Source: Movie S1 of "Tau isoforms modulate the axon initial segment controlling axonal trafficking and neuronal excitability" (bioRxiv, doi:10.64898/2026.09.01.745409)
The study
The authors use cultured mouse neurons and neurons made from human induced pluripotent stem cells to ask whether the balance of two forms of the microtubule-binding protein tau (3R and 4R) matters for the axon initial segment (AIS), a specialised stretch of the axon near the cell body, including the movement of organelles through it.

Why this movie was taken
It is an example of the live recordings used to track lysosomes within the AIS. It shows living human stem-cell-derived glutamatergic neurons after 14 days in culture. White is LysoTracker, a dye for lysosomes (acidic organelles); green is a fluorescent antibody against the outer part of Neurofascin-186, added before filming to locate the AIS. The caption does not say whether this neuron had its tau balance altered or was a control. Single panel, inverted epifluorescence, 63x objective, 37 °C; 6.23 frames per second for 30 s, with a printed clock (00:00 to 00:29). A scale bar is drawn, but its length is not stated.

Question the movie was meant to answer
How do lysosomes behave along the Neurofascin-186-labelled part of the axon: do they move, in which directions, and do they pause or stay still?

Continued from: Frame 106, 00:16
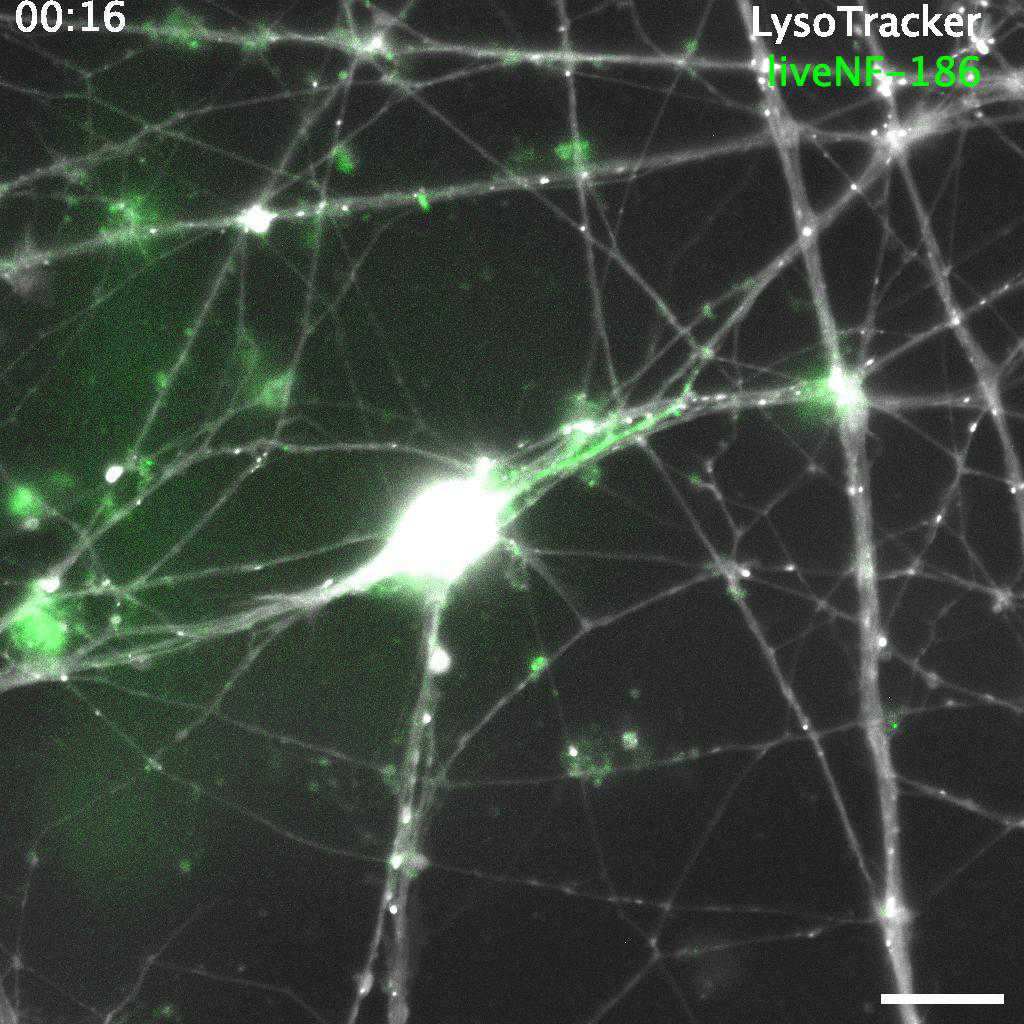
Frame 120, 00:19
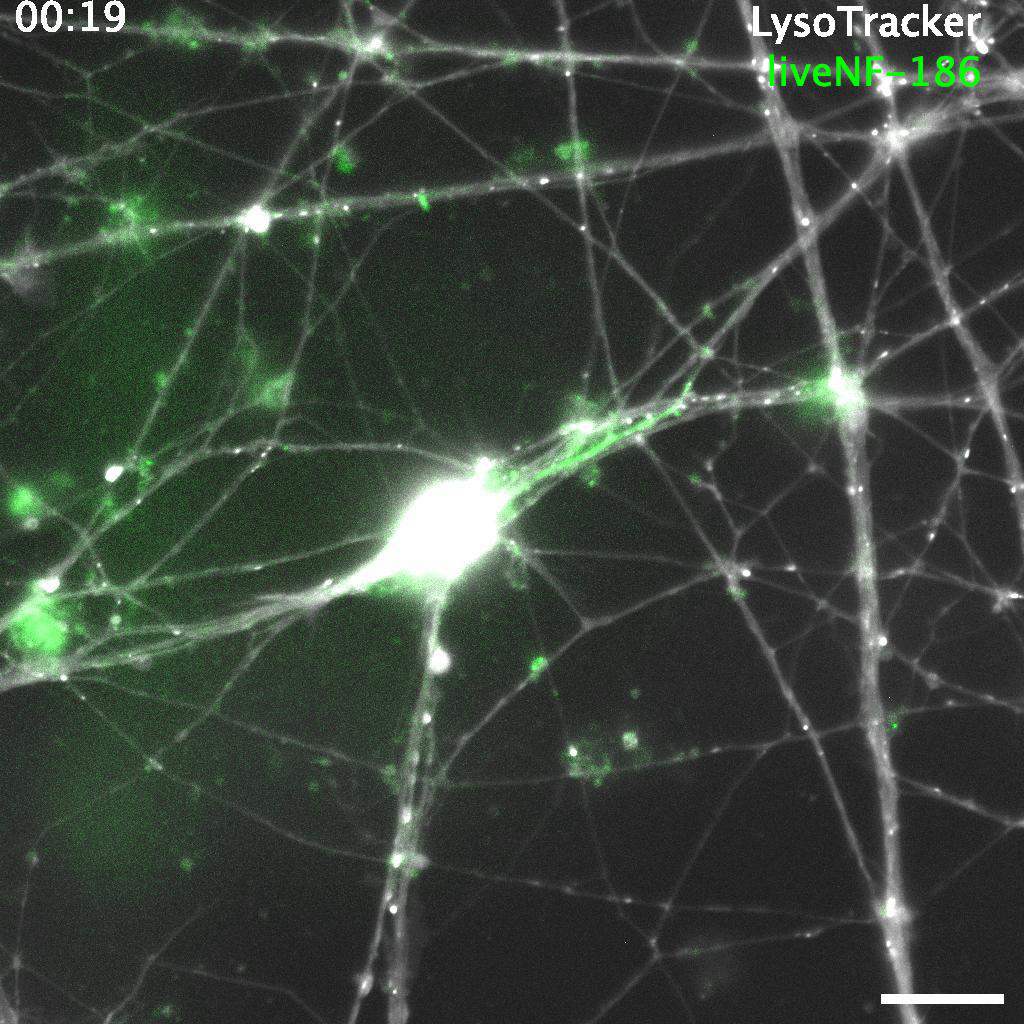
A lysosome is entering the labelled AIS from its outer end. In the side branch, a small one that had crept up to the label now moves steadily inward through Neurofascin-186-positive membrane, as expected of dynein-driven return. The opposite traffic continues: the faint lysosome on the strand's lower edge moves outward, then slows at the end of the interval, and the distinct one past the row of three keeps advancing away from the soma. The row itself and the large organelle beside the strand stay docked, the latter still overlapped by the lysosome that reached it.

The long-distance runner in the thick bundle makes a small advance early in the interval, then barely moves just beyond the neurite crossing it had entered. Microtubules meeting or ending there could hold it, but chance motor detachment would look the same.

In the thin neurite beyond that bundle, two lysosomes move the same way, the one behind covering more distance. If they share one axon, the same motor type is likely for both, with unequal engagement or local obstacles setting their speeds. Another edges away from the bright junction along a fine branch.

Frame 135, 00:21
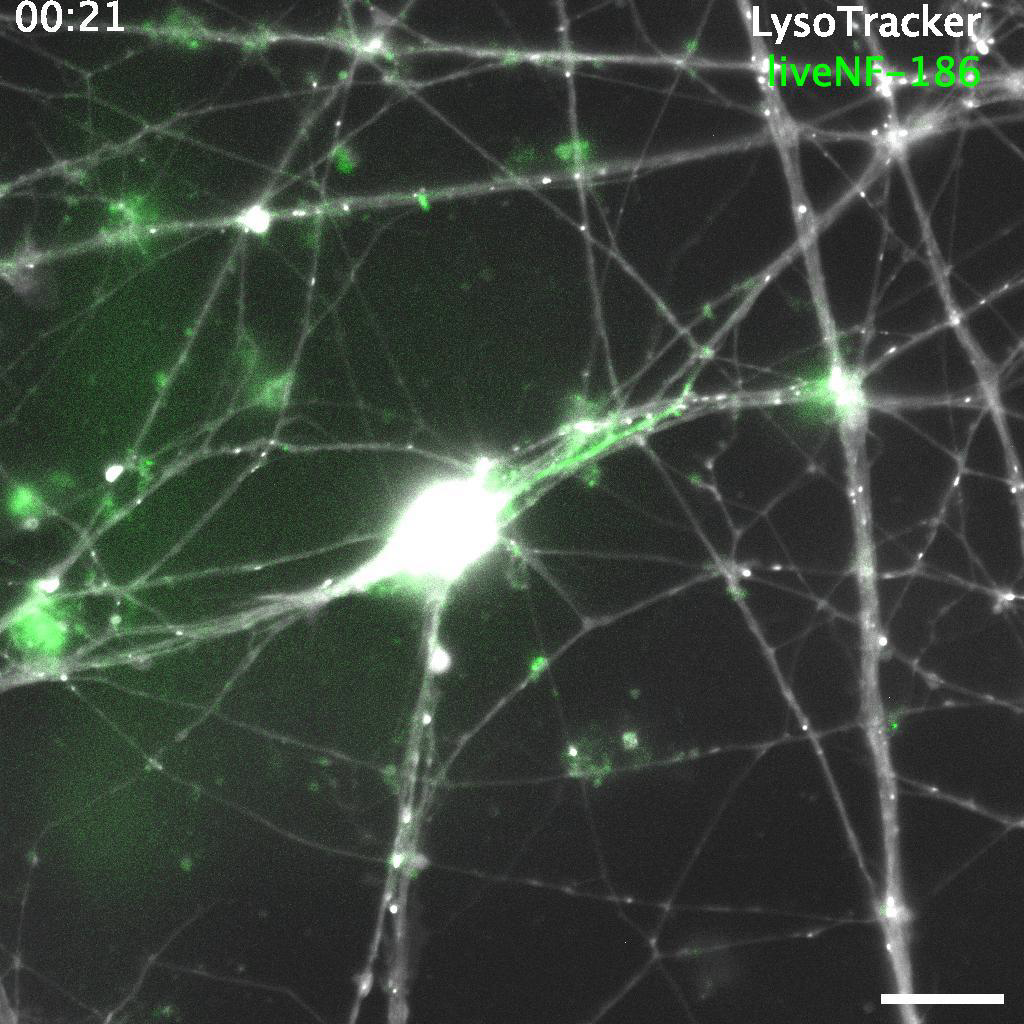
Lysosomes around the AIS keep moving in both directions, each with its own pauses. The distinct one past the row of three makes its fastest outward advance so far, while the faint one on the lower edge of the Neurofascin-186 strand nearly stalls and then picks up again. In the side branch, the small inward lysosome nears the bend through labelled membrane. Farther out on the same branch, a brighter one also creeps toward the AIS. Two organelles going home along one process support uniform track polarity and dynein there.

The row of three, the large organelle beside the strand and the descending-neurite puncta have held for about 21 seconds, so docking persists among movers.

The long-distance runner in the thick bundle resumes the same way, advancing mainly early in the interval and then only creeping. Repeated restarts without reversal favour one motor type re-engaging over a tug-of-war in which control changes hands. In the thin neurite beyond, the two lysosomes still travel the same way, the rear one slightly faster.

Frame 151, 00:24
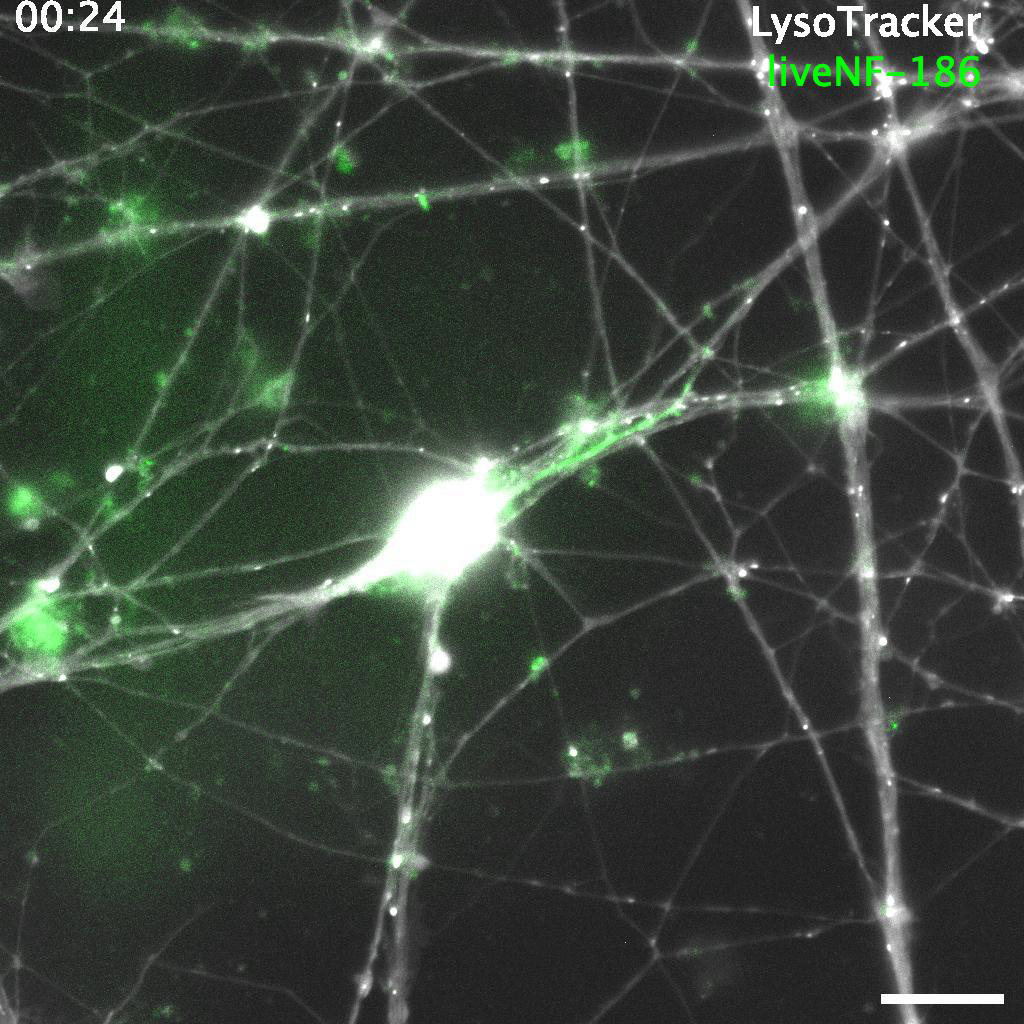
Two lysosomes complete legs of opposite journeys at the outer end of the labelled AIS. The small one coming in along the side branch passes through Neurofascin-186-positive membrane to the bend and is lost among brighter neighbours. The faint one on the strand's lower edge picks up speed outward and draws level with the same bend, having travelled beside nearly the whole labelled stretch. Dynein and kinesin are the likely respective motors, if both are in axons. Beyond the large docked organelle, another faint lysosome begins to move outward.

On the side branch, the brighter inward lysosome makes a sustained run in fairly even steps but remains well outside the strongest label. The distinct lysosome past the row of three slows almost to a halt.

The long-distance runner in the thick bundle rests just past the neurite crossing. In the thin neurite beyond, the front lysosome of the pair now covers more ground, so their gap widens; local engagement, not a fixed speed, seems to set the pace. The large organelle, the row and the main descending-neurite puncta have held for about 24 seconds.

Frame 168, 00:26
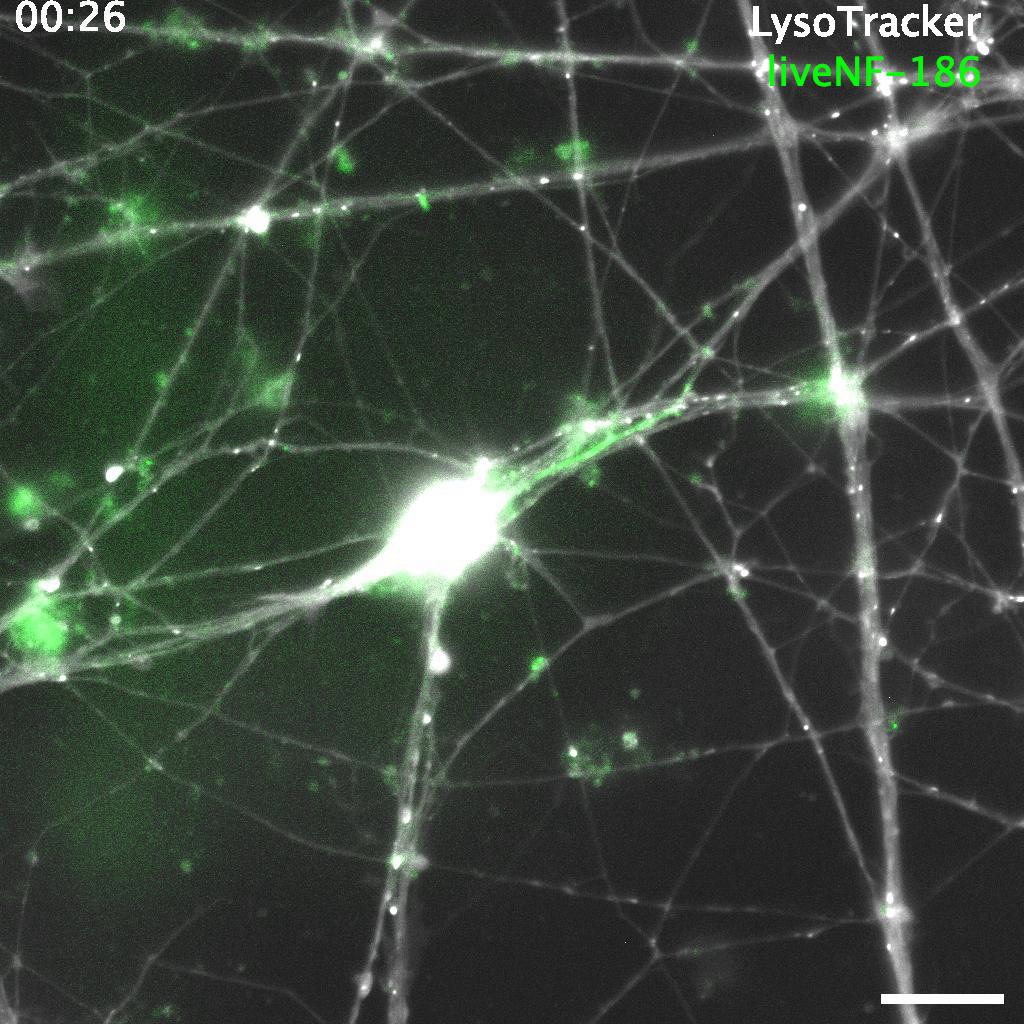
An outbound lysosome has now passed the far end of the labelled AIS. The faint one that followed the lower edge of the Neurofascin-186 strand moves beyond the bend and on along the unlabelled bundle. Because the label turns off into the side branch there, this organelle probably travels in a neighbouring axon rather than the labelled one. Two more move outward above the strand: a faint one reaches the bend, and an elongated one begins to draw out on the far side of the large docked organelle. It may be the lysosome that overlapped the large one earlier, which would mean passing rather than fusing, but its identity is uncertain.

On the side branch, the bright inward lysosome makes a further short advance, still short of the label. Past the row of three, the distinct lysosome takes another small outward step.

In the thin neurite beyond the thick bundle, one lysosome advances and then stalls while its partner keeps going, and another drifts from the bright junction. On the other side of the soma, a lysosome makes a longer move along a thin neurite. Such independent timing points to local motor engagement or obstacles. The large organelle and the row stay docked.

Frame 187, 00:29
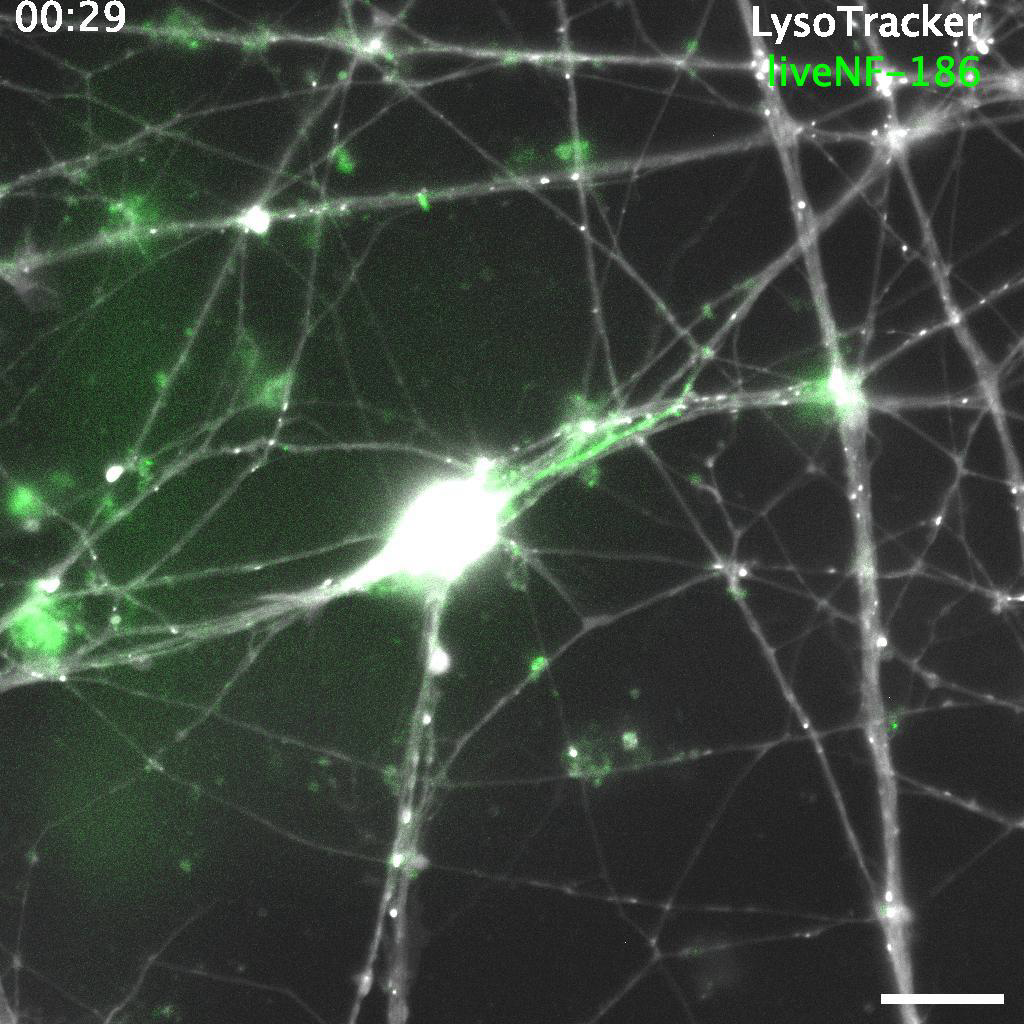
Transport ends as it has run, with lysosomes starting and stopping individually while a few stay docked beside the label. From the large organelle next to the Neurofascin-186 strand, the elongated lysosome separates outward and reaches the next docked punctum. The faint outbound one continues along the bundle past the row of three, leaving the labelled stretch behind. A small lysosome in the fine side neurite near the large organelle also runs farther from the AIS. By contrast, the distinct lysosome past the row is at rest, and the bright one coming in along the side branch has stalled short of the label.

In a thin neurite beyond the thick bundle, one lysosome makes a short step, and another edges away from the bright junction. At a neurite crossing farther from the AIS, clustered puncta draw apart. On the other side of the soma, a lysosome continues a longer move along its neurite.

The large organelle, the row and the main descending-neurite puncta have held for almost the full 29 seconds, probably tethered or lacking productive motors. The recording thus shows docking and two-way traffic side by side at the AIS, but it cannot tell whether tau balance sets their proportion.

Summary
This human glutamatergic neuron keeps most of its acidic organelles in the soma, docks some along its neurites and moves others both ways through the AIS region. From 00:00 to 00:29 the large LysoTracker-positive organelle beside the Neurofascin-186 strand, a row of three lysosomes just past the bend and the main descending-neurite puncta hold position, probably tethered or lacking productive motors.

From about 00:06 lysosomes leave the soma into the AIS bundle. A bright, elongated one stops at the large organelle by 00:14, and a faint one follows the strand's lower edge past the end of the label by 00:26. In the side branch where the label continues, small lysosomes travel inward throughout. Beyond the AIS, a lysosome leaves the bright junction at about 00:05, pauses near a neurite crossing at 00:14–00:16 and again just past it near 00:18, then settles from 00:21 to 00:29. Unsynchronised starts and stops suggest control at each organelle.

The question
The movie shows all three behaviours: lysosomes in the Neurofascin-186 region move outward, move inward, pause and stay still. The faint one takes about 15 seconds, from 00:09 to 00:24, to travel outward beside nearly the whole strand, with one slowdown near 00:19–00:21. Two small ones enter the label from the side branch and reach the bend, at about 00:14 and 00:23; their path lies in labelled membrane, so this is the firmest evidence for movement inside the AIS, and dynein is the likely motor. A distinct lysosome past the row advances outward, mainly between 00:14 and 00:21. No inward lysosome could be followed on to the soma, because bright neighbours hide it. The outward runner probably lies in a neighbouring axon, since it stays in the bundle where the label turns off. One neuron of unknown tau status leaves any tau effect unresolved.

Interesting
1. The thick-bundle runner pauses at the near edge of a neurite crossing and again just past it, always resuming the same way. Crossings might hold cargo through microtubule ends or contacts, but this is one organelle, so confidence is low. Mapping many pauses against crossings and labelled microtubule plus ends would test it.

2. The elongated lysosome runs from the soma to the large docked one, overlaps it from 00:16, and from about 00:26 an elongated lysosome draws out on the far side. The arrival is clear. Whether the same organelle passed, or fused and budded, is not. Two differently loaded lysosome cargoes under fast confocal imaging would show whether contents mix.

3. Lysosomes entering from the branch are small and move inward, while several at the soma end move outward. In mature rat neurons the AIS restricts kinesin-driven entry of degradative lysosomes and admits less degradative ones (PMC13734103). Whether the outward movers here are less degradative is a guess; a cathepsin-activity probe beside LysoTracker would test it.

